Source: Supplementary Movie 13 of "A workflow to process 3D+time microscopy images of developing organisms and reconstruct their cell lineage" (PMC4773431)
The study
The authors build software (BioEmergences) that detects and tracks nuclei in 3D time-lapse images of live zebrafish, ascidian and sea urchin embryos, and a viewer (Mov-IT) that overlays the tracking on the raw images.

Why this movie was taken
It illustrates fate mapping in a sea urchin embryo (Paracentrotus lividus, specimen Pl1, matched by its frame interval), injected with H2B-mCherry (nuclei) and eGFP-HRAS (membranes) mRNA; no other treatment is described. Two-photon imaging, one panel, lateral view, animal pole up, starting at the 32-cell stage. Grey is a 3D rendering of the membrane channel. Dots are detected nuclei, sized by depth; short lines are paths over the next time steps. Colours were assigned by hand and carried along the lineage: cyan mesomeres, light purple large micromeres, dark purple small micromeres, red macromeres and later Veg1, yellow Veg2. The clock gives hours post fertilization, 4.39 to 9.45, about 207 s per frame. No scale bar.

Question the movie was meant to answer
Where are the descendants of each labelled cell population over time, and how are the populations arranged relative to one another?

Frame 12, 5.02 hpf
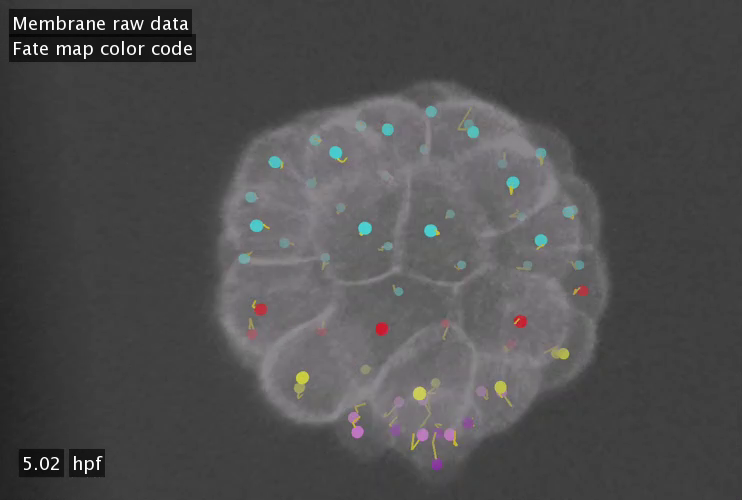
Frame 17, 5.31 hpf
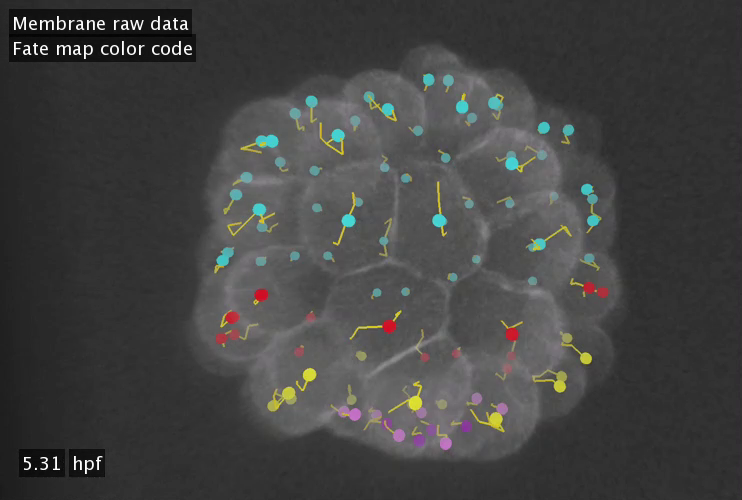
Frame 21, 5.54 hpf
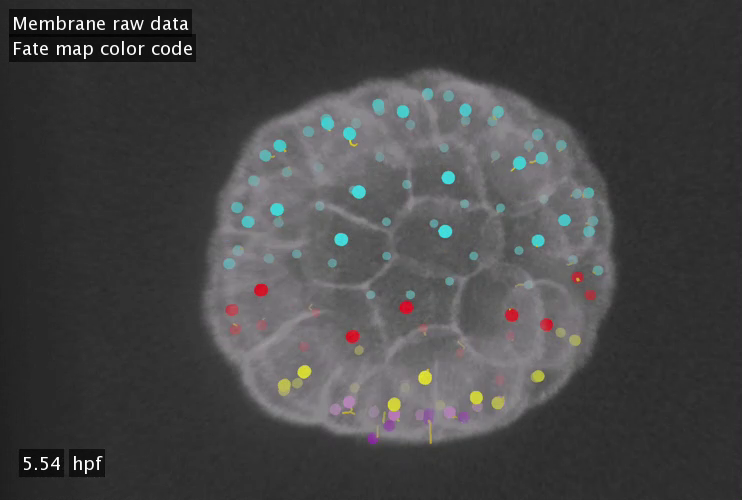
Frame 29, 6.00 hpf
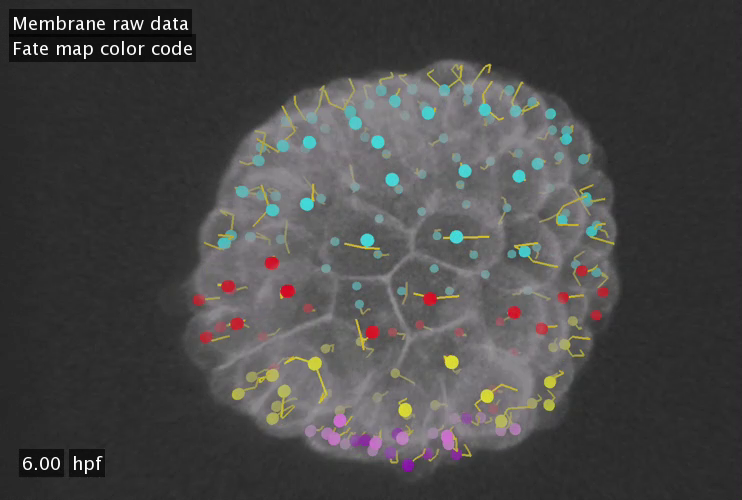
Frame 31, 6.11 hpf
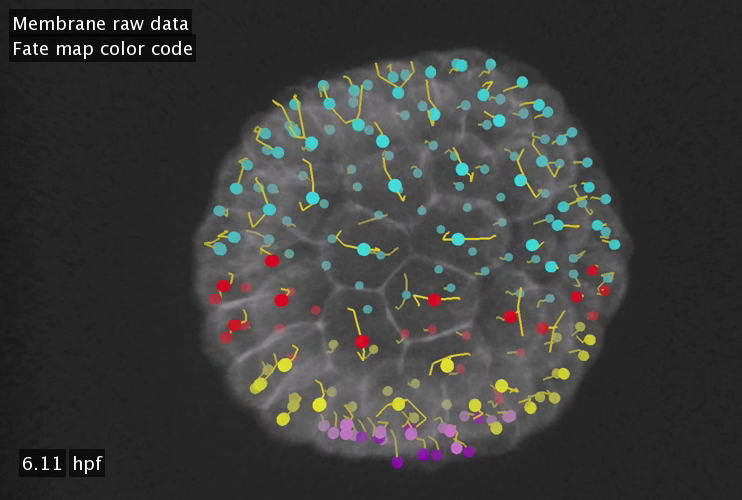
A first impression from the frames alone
Mesomeres turn their division axis by 90° each round, while neighbouring Veg1 lines repeat the same axis. Seen: the front mesomere divides sideways (about 4.8 to 4.96 hpf). Both daughters divide animal-vegetally (5.37 to 5.42), and the equatorial granddaughters divide sideways (6.17), so the axis turns each time. One front Veg1 line instead goes vertical (macromere split), sideways (5.37), sideways (about 6.2), then vertical (7.15). It is probably vertical again at 8.76, if the arched cell is a daughter of the 7.15 division. The sister line splits vertically at about 6.2, and both of its daughters split near-vertically again at about 7.26 to 7.38. Known: a 90° alternation is the usual default in cleaving embryos, from centrosome geometry and the long-axis rule. Inference: Veg1 may override this default through cell shape, squeezing between mesomeres and Veg2, or a polarity cue along the animal-vegetal axis. Repeated vertical splits would deepen the belt and create daughters at different distances from vegetal signals.

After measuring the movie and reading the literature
Both tissues sometimes repeat a division direction
In one sea urchin embryo the division directions the first reader listed are real, but cells above the boundary can also repeat a direction and half of the counted divisions below it turn, so this movie does not establish different rules for the two tissues.

What this movie cannot test comes first: there is no second embryo and no perturbation, so any rule for a whole tissue, and any cause, stays open.

A cleaving embryo often turns its division direction by a right angle each round. The first reader proposed that front mesomeres obey this while the Veg1 cells below repeat their axis. I linked the coloured dots, measured each division axis on a sphere, and checked raw chromosomes in Movie 3, apparently the same face.

The listed events are real. The front mesomere divided sideways, its daughters animal-vegetally, and the two equatorial granddaughters sideways (turns of 84, 72, 88, 78°). The right-hand Veg1 line divided sideways twice running (turn 25°). The left-hand line's two daughters repeated its animal-vegetal axis (turns 38, 2°). The cell at 8.76 hpf does descend from the 7.15 hpf division and repeated (turn 17°).

The contrast is not established. The reader followed only the lower mesomere granddaughters; their upper sisters, dividing at the same time, turned by 14 and 49°. Movie 3 shows this directly, with horizontal plates above and vertical plates below. In Veg1, four of eight turns were large (88, 77, 80, 85°), including both daughters of the line that had just repeated. Repeats numbered 1 of 12 in the mesomere clone and 4 of 8 in Veg1 (p = 0.11; p = 0.34 on the angles). Wider counts were 2 of 15 and 3 of 10 (p = 0.36), or 3 of 16 and 3 of 11 (p = 0.66). The direction always favours the reader, so a real difference is possible but unproven.

Cause is untested. In the third round five of seven cells divided within 25° of their long axis, including both repeaters, but one clearly did not and one could not be segmented reliably. Across 21 divisions the match was marginal (p = 0.053), and none of four fourth-round Veg1 divisions in the clone fitted. Shape is a reasonable guess for that one round. An animal-vegetal cue would not explain a repeated sideways division.

The source paper shows no division-axis plot in anything I viewed: Figures 1, 2 and 6 and Supplementary Figures 3 and 4. The nearest paper opened, from the same lab, modelled division angle as random in the sheet and still obtained clear borders. The species atlas stops naming tiers at 60 cells. In ascidians, apical shape sets whether spindles rotate. What remains is 20 mother-daughter pairs from one embryo: a small case of a known phenomenon.

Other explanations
1. Veg1-specific override by a polarity or Wnt cue: about 8%. For: 4/8 repeats against 1/12. Against: p = 0.11-0.34; a mesomere repeats too; the right Veg1 repeat was equatorial, which an animal-vegetal cue would not give. No perturbation exists to test it.
2. Late bias of Veg1 to animal-vegetal division, independent of the mother's axis: about 20%. For: all five late front-clone Veg1 axes lie between 61 and 113° (frames 49-77). Against: other Veg1 lines gave 15° (frame 55), 33° (frame 45) and 147° twice (frames 72, 73), though also 66° (frame 45) and 113° (frame 70). No second embryo.
3. Tracking or overlay artefact: under 5% for rounds 1-3, because raw plates agree; about 10% for some off-centre round-4 pairs, not checked one by one.
4. Projection: could move angles by 10-20° and so move the borderline turns (38, 46, 49°) across the cut-off, but would not make the 2 or 14° turns near 90° (inference).

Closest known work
NEAREST: PMC5133568 (opened by keyword): same lab, five digital sea urchin embryos. Its model divides cells at an angle drawn randomly within the epithelial plane, and it says clear-cut borders can emerge 'without the need to bias the division orientation'. Same: blastula lineages and population borders. Differs: no mother-daughter axis measurement in the passages read.
PMC9664562 (opened by keyword): P. lividus atlas. Mesomeres divide equatorially then meridionally, macromeres meridionally then equatorially into veg1/veg2. Same: first movie round. Differs: gives no axes after 60 cells.
PMC5319837 (opened by keyword): in ascidians 88% of cells divide within 30° of the apical long axis; some spindles rotate by about 90°, others stay fixed. It cites Pierre et al. 2016 and Minc et al. 2011 for sea urchin shape rules (not opened). Same: turn or repeat by shape. Differs: ascidian, much stronger statistics.
PMC9380389 (opened by keyword): sea star, early cleavage planes only.
LEFT AS NEW: only a small record of axes after 60 cells in 20 mother-daughter pairs of one P. lividus embryo; not a rule.

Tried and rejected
Angles from the yellow path lines: rejected in favour of dot positions. Automatic shape test over all front divisions: marginal and poorly registered. Tracks after frame 58 were left out of the group comparison because crowding made some apparent divisions look false; frame 77 was kept for its continuous track, and dropping it gives 3/7 v 1/12, p = 0.12. One off-centre mesomere repeat (19°, frame 32) in a check falls outside the filtered set; including all listed pairs gives 3/16 v 3/11, p = 0.66. Literature searches returned no paper measuring late Veg1 axes; they cover titles and abstracts of open papers only.

